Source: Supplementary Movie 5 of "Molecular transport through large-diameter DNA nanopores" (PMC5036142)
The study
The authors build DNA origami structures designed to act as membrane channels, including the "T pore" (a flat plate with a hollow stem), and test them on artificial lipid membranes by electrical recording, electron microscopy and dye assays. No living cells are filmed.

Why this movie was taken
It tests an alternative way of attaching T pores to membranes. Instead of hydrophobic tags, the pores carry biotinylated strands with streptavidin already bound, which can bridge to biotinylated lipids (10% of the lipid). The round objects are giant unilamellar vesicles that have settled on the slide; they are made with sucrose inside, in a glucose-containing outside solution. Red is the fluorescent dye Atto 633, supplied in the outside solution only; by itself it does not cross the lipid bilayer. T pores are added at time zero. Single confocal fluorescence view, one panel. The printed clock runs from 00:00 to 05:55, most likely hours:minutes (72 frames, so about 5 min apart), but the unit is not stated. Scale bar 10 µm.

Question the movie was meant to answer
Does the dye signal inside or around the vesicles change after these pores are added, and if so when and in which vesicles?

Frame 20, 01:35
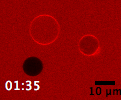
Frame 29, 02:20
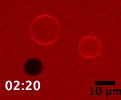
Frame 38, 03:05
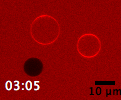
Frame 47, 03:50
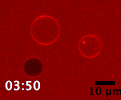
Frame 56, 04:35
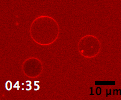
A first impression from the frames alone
One vesicle enlarges and stays enlarged to the end, while the largest keeps its size. Seen: its outline is about 10 µm across while sealed and about 11 µm or more from 02:40 on, still so at 05:55. The largest vesicle ends at about its starting diameter, and the third ends only slightly wider than it began. The notes assigned most of the later widening to focus, but it persists after the third vesicle narrows again. Established knowledge: bilayers stretch only a few percent in area before rupture, so a true change this large needs extra lipid or stored folds. Inference: it may have absorbed the attached lipid body, or swollen into membrane reserve as solutes exchanged. As dense sucrose leaves, the vesicle could also shift or change shape on the slide, so the section may cut nearer its equator.

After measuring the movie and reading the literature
One of three leaky vesicles appears to grow
One of three artificial vesicles showed an outline 6-10% wider after it became leaky and a clump on its side went out of view, while the other two became slightly narrower; true growth is likely, but where the extra membrane came from was not tested.

What cannot be tested comes first: there is no z-stack and no lipid label, so neither the true equator nor the origin of any added membrane can be measured. Everything concerns 1 of 3 vesicles in one movie.

Three sugar-filled vesicles sit in dye; pores are added and they become leaky one after another. The second, which carries a clump, was said to end wider. With one edge model for dark discs and bright rims, it is 10.0-10.3 µm wide until frame 25, 11.4 µm in frames 33-40, and 10.9 µm from frame 41 to the end. That part holds. The largest vesicle in fact narrows by 4.7%, and the third ends narrower.

Optics do not easily explain it. Simulated filling makes outlines smaller. Focus wanders, moving vesicles 2 and 3 together, but at matched vesicle-3 size vesicle 2 is 10.0 px before frame 25 and 11.0-11.4 px after frame 33. Assuming spheres on glass, vesicle 3 has the same fitted radius, 5.3 µm, early and late, while vesicle 2 goes from 5.3 to 5.7 µm. A large sphere of fixed size would first have had to lie impossibly low, unless the focal plane was about 2 µm higher than fitted or the vesicle was flattened. Not everything fits: the late wobble ratio is 0.58 where 0.73 is predicted, the early ratio falls from about 1.0 to 0.6 with the window chosen, and frames 30-40 fail the prediction. I put true enlargement at 0.75.

The clump excludes dye, lights up as the vesicle leaks, peaks at frame 23 and falls abruptly by 24. Widening begins 2-3 frames later. Absorption is one reading; rolling out of view is another. In the paper's Supplementary Fig. 21b a leaky vesicle with a large clump keeps the clump and does not grow, so a leak and a clump are not enough. The vesicles of Movies 1-4, only two of them, do not grow either, but have no early clump. I put the clump as source at 0.4. The one-frame narrowing at frame 41 is partly focus, because vesicle 3 narrows too.

The paper does not report this. Its text, Figs 3 and 4, Supplementary Figs 17-21 and Note 4 treat dye influx; the nearest remark is a wheel-pore vesicle that changed volume and then burst. Bilayers growing from an attached lipid store are published, as is swelling into invaginations. What is left is a single probable case of known membrane behaviour.

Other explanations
1. Constant size, section moved nearer the equator (lifted, or flattened then rounded). For: V2 is cut above its middle; rim is sharpest in frames 33-40; late wobble slope 0.58 lies nearer the fixed-size prediction (about 0.5, my hand estimate) than 0.73. Against: a sphere of radius 5.74 µm would need its centre at 3.8-4.4 µm early, lower than the glass allows; it becomes possible only if the plane was at or above about 8.6 µm in frames 18-25, against fitted 6.6-7.0 µm. A flattened vesicle is not excluded, though rounding up should narrow, not widen, the equator. Likelihood 0.22.
2. Edge-definition artefact. Wrong sign in simulation; V1 makes the same transition and narrows; V2 widens after it. 0.03.
Within true enlargement (0.75), the membrane source is split as: the clump 0.4; hidden reserve such as folds, tubes or inward buds 0.25 (for: bright internal spots from frames 21-22; against: vesicles 1 and 3 leaked without growing); another vesicle or lipid clump fusing between 5 min frames 0.08 (no event seen); stretch alone 0.02 (area change too large).

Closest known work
Nearest opened: PMC6510758. Giant bilayers attached to a bead-borne lipid store grow under osmotic drive, using a reserve of a few tens of square microns. Same: growth from an attached store of similar size. Differs: bead store, imposed osmotic drive, no nanopores.
PMC10859933 (opened): invaginations give area back to a re-swelling GUV. Differs: osmotic cycles, no pores.
PMC10919074 (opened): oil residues in inverted-emulsion GUVs destabilise porated membranes; no size increase in the passages read.
PMC5036142 (source, opened): wheel-pore vesicle changes volume, then bursts.
PMC6906287 (opened): another large DNA nanopore; keyword search found no vesicle swelling.
PMC6096984 and PMC8564416 (abstracts only): light-driven area increase above 5%; nanotubes recruited as area under tension.
Left as new: only that one GUV made leaky by DNA origami pores probably enlarged by 6-10% and survived.

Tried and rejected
Edge artefact (simulation): wrong sign. Focus alone (matched frames, wobble slopes, background level as proxy): explains about ±0.3 px, not the step. Rejected from the first reader: largest vesicle keeps its size (it narrows 4.7%); third ends wider (it ends narrower). Frames 30-40 wobble fit fails the prediction (0.05 against 0.61); V2 was changing then, so it tests little, but it is not support. Frame 1 fits unreliable (rim width above 1.8 px) and excluded. Clump area could not be measured: one plane, no lipid label. My first version's claim that the frame-41 drop shows membrane returning to stores is withdrawn: vesicle 3 also shrank in that frame, so focus contributes. Movie 2 automatic sizing failed; judged by eye.

